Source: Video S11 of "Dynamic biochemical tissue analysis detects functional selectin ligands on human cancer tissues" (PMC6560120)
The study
The authors develop a flow-based assay, dynamic biochemical tissue analysis (DBTA). Microspheres coated with a molecular probe, such as a selectin or an antibody, are perfused over human tissue sections in a parallel plate flow chamber at a set wall shear stress, and their interaction with the tissue surface is recorded. It is meant to test for selectin ligands under flow, unlike static immunostaining.

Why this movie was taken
It belongs to the part that compares the flow assay with immunostaining of serial sections for CD24, CD44, CD45 and PSGL-1. The tissue is a formalin-fixed, paraffin-embedded, deparaffinised section of human colon adenocarcinoma, so it is not living. The probes are polystyrene microspheres, mean diameter 10 µm, coated with human P-selectin-Fc; they appear as black circles. For this experiment, probes were perfused at 500,000 per mL and 0.50 dyne/cm². Single grey-scale transmitted-light view; no fluorescent marker. DBTA video for counting adhesion was captured at 10 frames per second; the frame interval of this file is not stated. No clock or scale bar is printed.

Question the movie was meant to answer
Do P-selectin-coated microspheres interact with this tissue under flow, and if so, where and in what way?

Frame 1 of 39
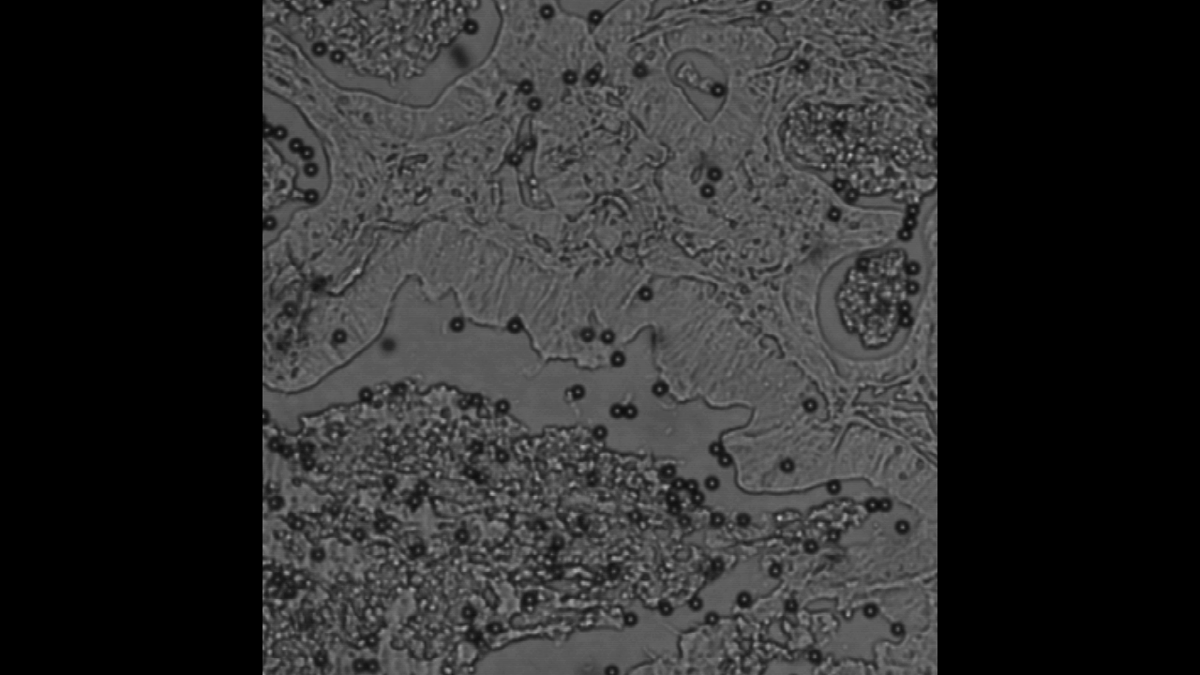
This is a fixed section of colon adenocarcinoma, so the only live process is molecular recognition between preserved tissue glycans and P-selectin on the beads. Tall columnar tumour cells stand side by side, giving the striated epithelial band, and enclose gland lumens; fibrous, cell-rich stroma lies between the glands. The lumens hold granular material, probably shed cells, necrotic debris and mucin, separated from the epithelium by smooth, apparently tissue-free gaps.

In the body, P-selectin on activated endothelium and platelets binds sialylated, fucosylated glycans on carriers such as PSGL-1, and on CD24 in some carcinomas. Its bonds form and break quickly, so under shear they can slow a passing cell into rolling or briefly tether it. Here the roles are reversed: the tissue offers the ligands and the bead carries the selectin, at a gentle 0.50 dyne/cm².

Perfusion has already delivered many probes. They are most numerous over the luminal material and also line some apical and debris edges, with fewer scattered over the epithelium and stroma. A few blurred, dark shapes are probably beads above the tissue plane. One frame cannot separate bound, rolling and passing beads, and some lie over bare gaps, where debris edges or non-specific sticking could hold them. Displacement in later frames must decide.

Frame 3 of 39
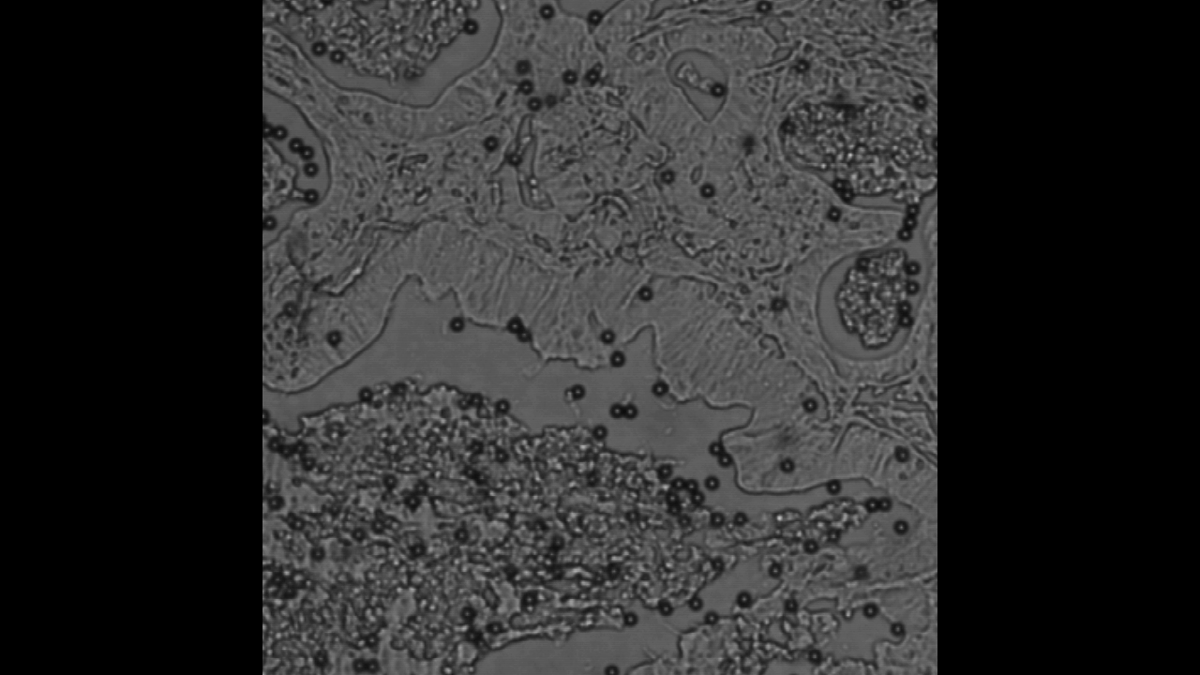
The fixed tissue now sorts the P-selectin beads by how firmly they are held. Most probes on luminal debris, gland contents and apical edges keep their positions while others travel in one common direction, so flow is running and these beads resist it. Multiple selectin–ligand bonds could do this, but lodging at debris edges could too.

A few probes creep by a fraction of a bead diameter between frames, including one on the columnar epithelium and another at the debris edge. Such slow advance suggests rolling, with trailing bonds breaking as new ones form ahead.

Other probes cross stroma or epithelium in steps of about one and a half to nearly four diameters and are probably moving freely near the surface. One reaches the epithelial edge beside a stationary bead; the next frames must show whether it is captured.

Several beads over the luminal gap also stay put. Some of these touch thin wisps of material, perhaps mucin or shed debris, but others have nothing visible beneath them, so retention alone does not prove ligand recognition.

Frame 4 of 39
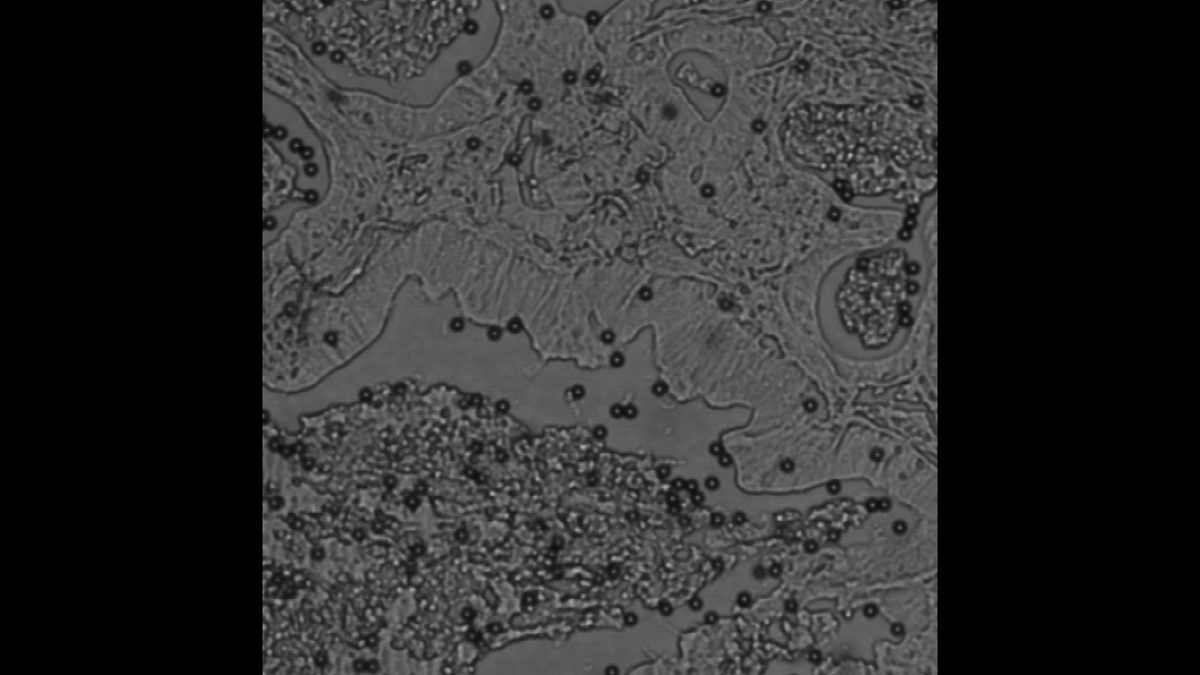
The epithelial edge does not capture the approaching probe: it passes the stationary bead and travels about one and a half to two diameters beyond it, while its neighbour stays put. Proximity is therefore not enough; probably too few ligand bonds formed during that brief contact.

Several other probes advance about one to one and a half diameters over stroma and epithelium. If frames are 0.1 s apart, that is roughly the speed expected for an unbound 10 µm bead near a wall at this shear, so these are probably untethered. Faster, including blurred, beads are likely higher in the flow.

By contrast, the probe on the columnar epithelium creeps again by about a fifth of a diameter, far slower than free beads, which strengthens the rolling interpretation. Several others hold still on the epithelial face and one on open stroma. With no obvious edge to lodge against, they suggest adhesion, though non-specific sticking remains possible without a control.

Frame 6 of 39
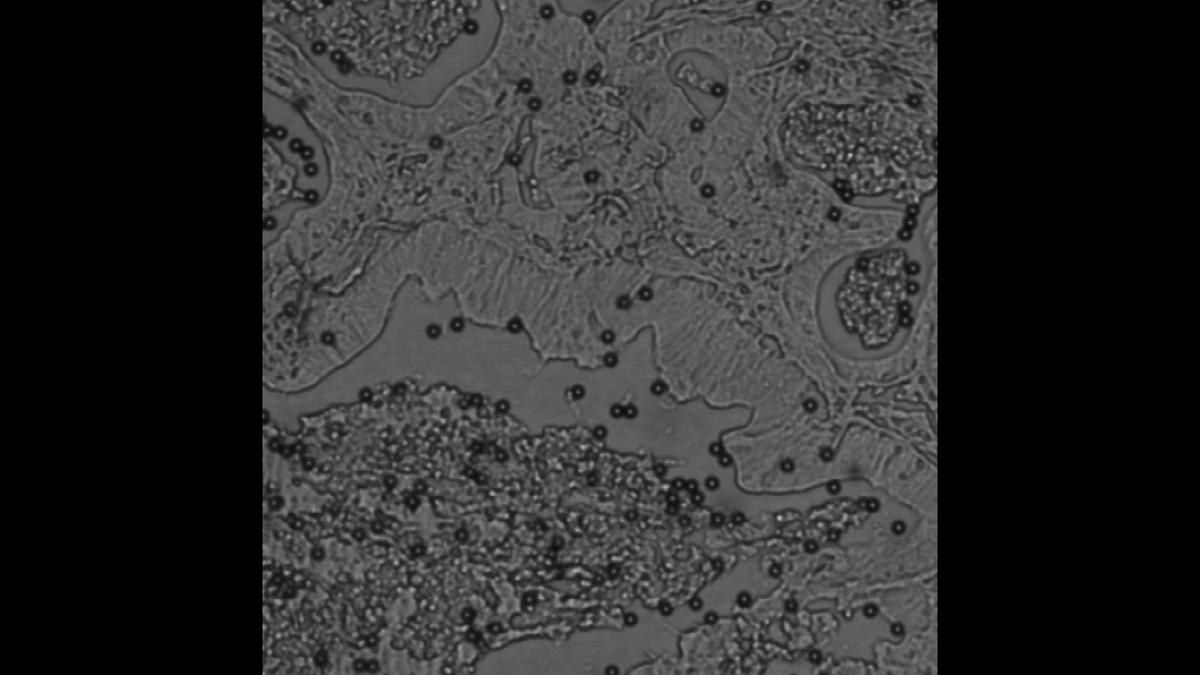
The tissue keeps the P-selectin beads in distinct mobility classes, which points to differences in bonding rather than in flow. The probe that earlier escaped the epithelial edge now passes a second stationary bead at the gland surface and continues over bare lumen in near-equal steps of about 2.3 diameters per frame. Others cross stroma and epithelium steadily at about 1.4 to nearly four diameters per frame, so none shows a clear tethering pause, even beside held beads.

The rolling case is stronger because creeping persists at several tissue sites: the probe at the apical tip of the tumour epithelium, the one on the columnar face and another on the upstream-facing debris border each advance by up to about a quarter of a diameter per frame, several times slower than the slowest free probes. Fast bond turnover would explain this, though bead rotation is not visible.

At the debris tip, the upstream bead of a touching pair comes loose and slides past its partner, which does not move. Most luminal beads stay fixed.

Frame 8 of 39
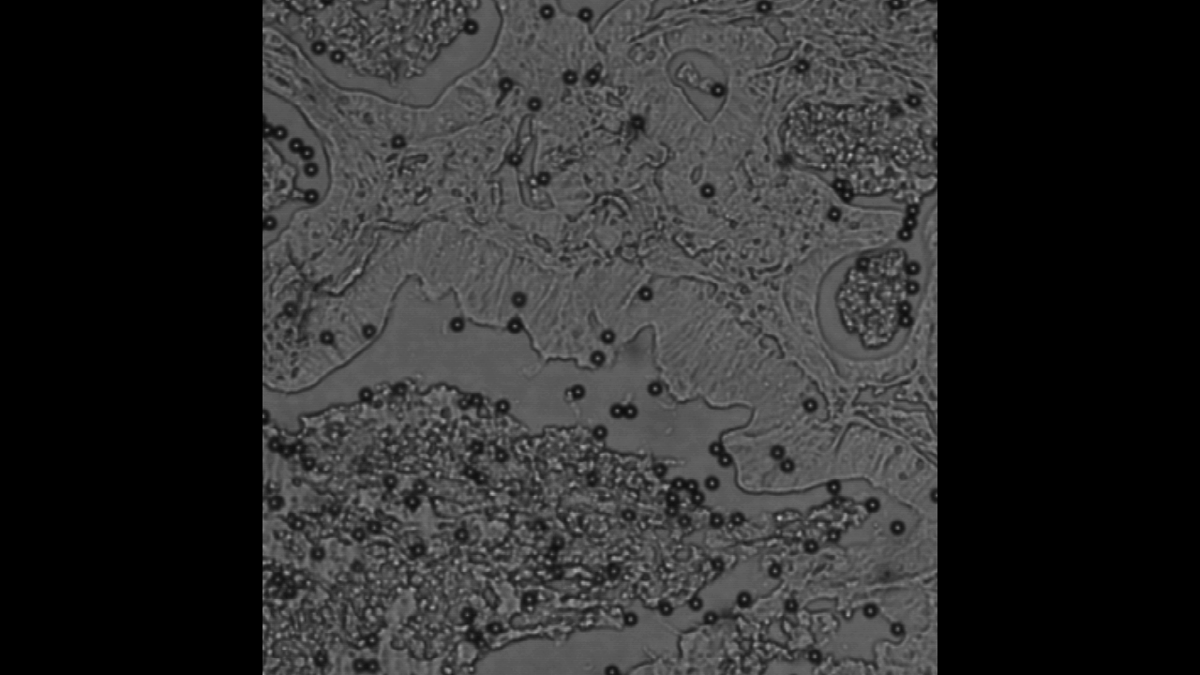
The P-selectin beads now show that slow travel on this tissue is irregular, as expected when a few short-lived bonds share the load. The probe at the apical tip keeps moving along the tumour-cell border by roughly 0.6, then 0.4 of a diameter, only two to three times slower than the slowest free ones, while the one on the columnar face barely shifts. Ligand density probably varies locally.

A probe over the upper stroma, held until now, advances less than half a diameter, then about one, so it may be losing its last bonds, although brushing rough tissue could also delay it. Others keep nearly even steps of about one and a half to four diameters, including one that crosses from bare lumen onto epithelium without slowing. Contact with epithelium therefore does not guarantee capture.

At the debris tip, the bead that slid past its partner travels nearly three diameters along the debris and then slows to about 0.4, while the partner stays put.

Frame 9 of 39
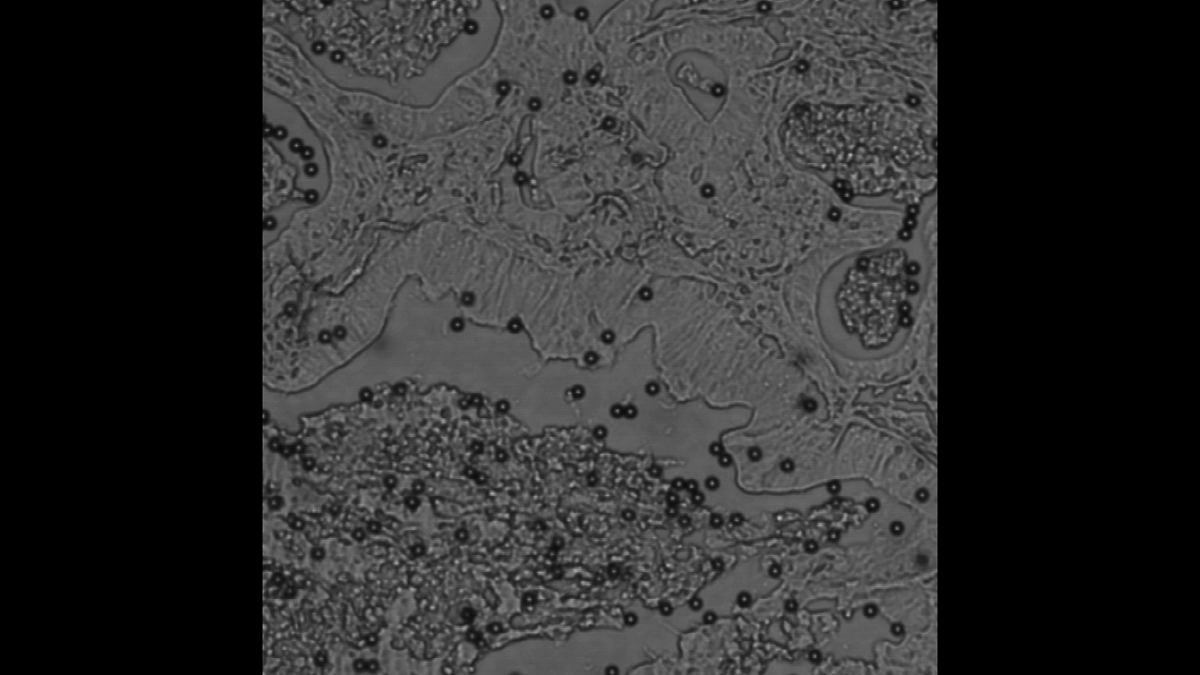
The tumour epithelium still acts as a patchy substrate for P-selectin, holding some beads while neighbours pass freely. The probe at the apical tip advances another half a diameter along the cell border, so its slow travel persists, probably through repeated bond turnover. Another probe crosses the same epithelial band by nearly four diameters, passing close to held beads. At that speed it is probably travelling above the ligands.

The probe that left the debris tip has now almost stopped, moving only about 0.1 of a diameter after 0.4. The debris has slowed a loosened bead again, through new bonds or simply through rough material.

In the upper stroma, one probe shifts about 0.3 of a diameter obliquely to the flow beside a dark fibre, after a full diameter in the frame before, so tissue relief is probably obstructing it or a few bonds have re-formed. Other stromal probes advance about one and a half to two diameters, consistent with little or no tethering.

On the left-hand epithelium, a moving probe has come within about a diameter of a nearly stationary one; whether it is captured remains open.

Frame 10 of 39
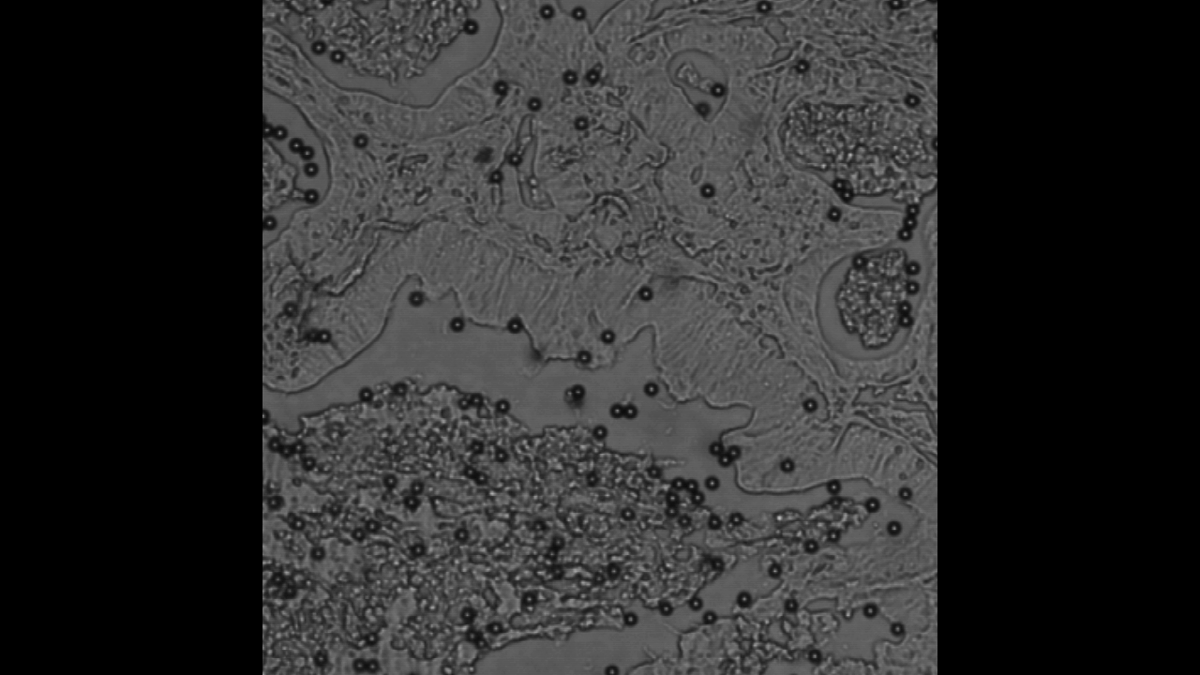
The fixed tumour tissue continues to retain P-selectin probes by local contact, without a general slowdown. The probe on the apical tip advances another half a diameter along the tumour-cell border. Its nearly repeated short steps support rolling over successive ligands rather than a single snag, although surface friction cannot be excluded. The bead re-slowed on the debris near its tip is now still.

On the left-hand epithelium, the open encounter most likely ends in escape: one bead remains at the held bead's place and another lies just downstream, so the mover probably passed it, although a collision that displaced the held bead is possible. The probe that crossed the main epithelial band moves nearly four diameters onto bare lumen, again without capture. In stroma, one probe passes another held bead beside a narrow cleft, while a second creeps only about a tenth to a fifth of a diameter.

A further probe, slowing slightly to about 1.6 diameters per frame, reaches two held beads at the rounded gland edge. It is a candidate for ligand capture or mechanical blocking; its next position must decide.

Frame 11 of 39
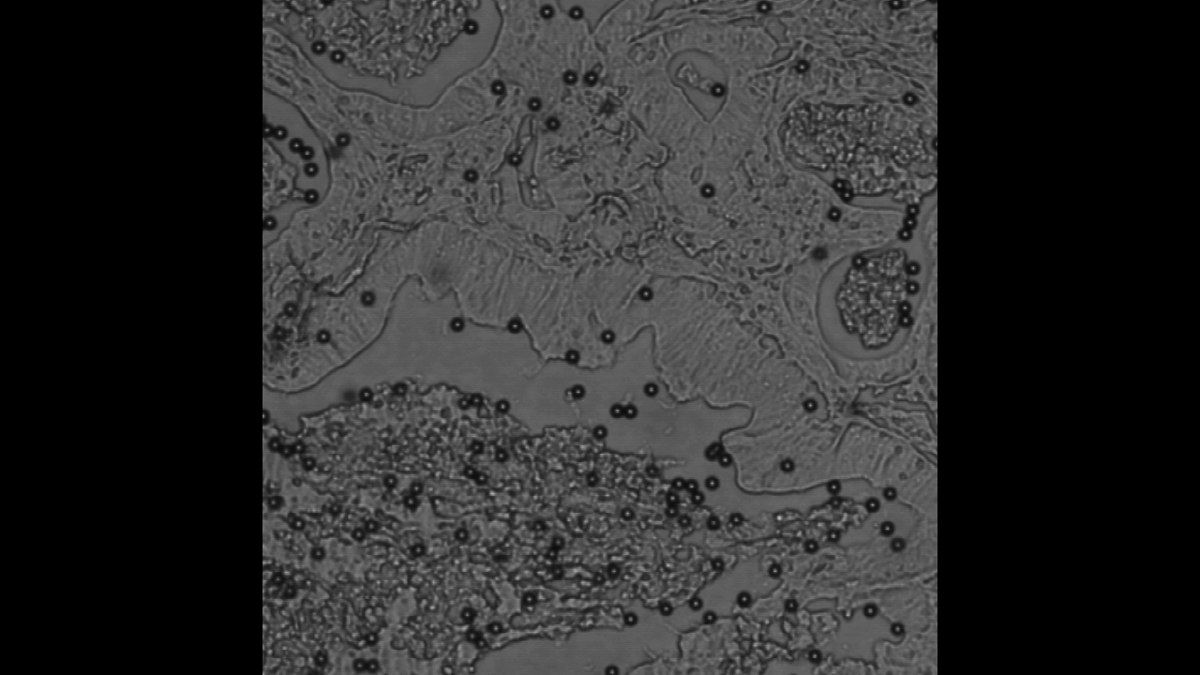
The tissue still releases most beads after contact, and two open encounters now look clearer. On the left-hand epithelium, the held bead stays while the one just downstream has left its side, supporting escape over capture or displacement. At the rounded gland edge, the arriving bead passes the first held bead and now overlaps the next, after about 1.4 diameters of travel. Initial contact did not arrest it, but the second contact remains unresolved.

The probe at the apical tip advances about 0.9 of a diameter along the tumour-cell border, its largest step yet and close to the slowest free beads. Its uneven travel fits fluctuating bond number, with few bonds left at this moment, though weaker friction would look similar.

Elsewhere, the probe over bare lumen moves nearly four diameters onto left-hand epithelium without slowing, and the bead passing the stromal cleft continues about 1.9. Its neighbour in the cleft stays fixed. Most debris-associated beads also remain held, which alone cannot separate ligand bonds from trapping.

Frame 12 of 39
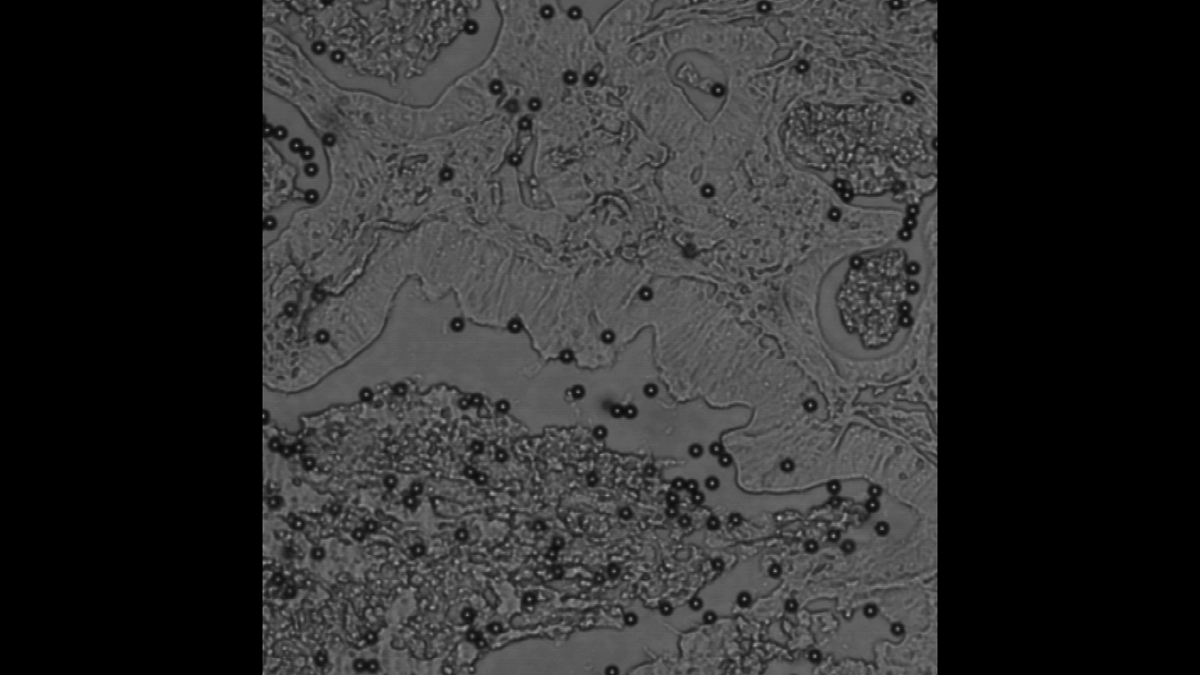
The tumour epithelium again lets a probe go after close contact: the bead overlapping the second held probe at the rounded gland edge has separated and moved about 1.4 diameters onto bare lumen, while both held beads stay essentially in place. This resolves the encounter as escape. The bead had slowed from about 1.9 diameters per frame to 1.4 while passing the pair, so any tether or collision was weak and brief.

The probe at the apical tip advances about 0.4 of a diameter along the cell border, after 0.9 before. This sustained, uneven slow travel still favours P-selectin bonds turning over, although friction along the border remains possible. By contrast, another probe crosses the left-hand epithelium by more than three and a half diameters without slowing, so it probably rides above the ligands.

A slower free probe, which has crossed the stroma at a steady 1.4 diameters per frame, drops to about 1.1 as it reaches the border of the left-hand gland. Near the right-hand end of the main lumen, another has moved about one diameter to reach a held bead. Capture of either is open. Most luminal beads stay fixed.

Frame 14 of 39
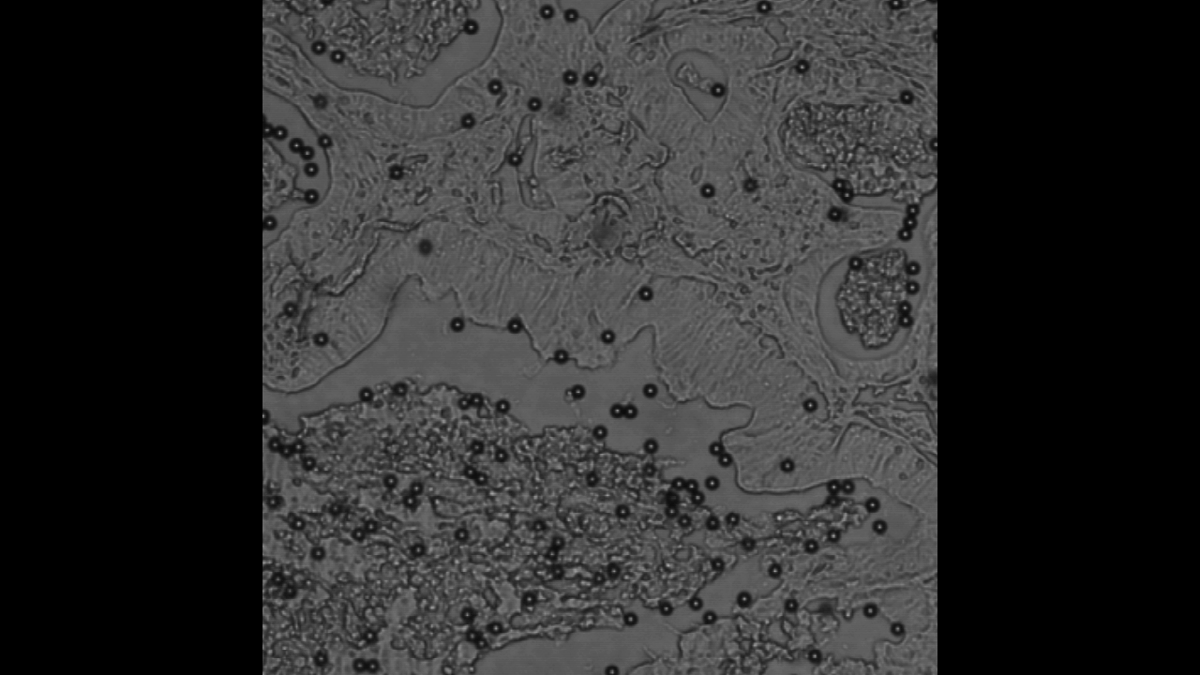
The fixed tissue now captures a free P-selectin probe. The bead that had crossed the stroma at about 1.4 diameters per frame drops to about 0.2, then 0.1, exactly at the border of the left-hand gland, where no bead sat before. Flow was carrying it off the tissue toward the open lumen, so no wall obviously blocks it and no other bead touches it; bonds to ligands at the epithelial edge are a plausible cause, although a snag on the edge is possible.

The apical-tip probe also slows, from 0.4 of a diameter to about 0.1, then 0.3, as extra bonds or a rough spot could produce.

The encounter at the right-hand end of the main lumen ends in release. That probe leaves its held neighbour, travels along the lumen beneath the epithelium at about one diameter per frame, and now reaches another held bead at the apical edge, where capture is open. The bead that escaped the rounded gland edge regains about 1.7 diameters per frame over bare lumen, so no tether persists. Another passes a held bead over debris at nearly four per frame, probably too high to test ligands. Most retained beads remain fixed.

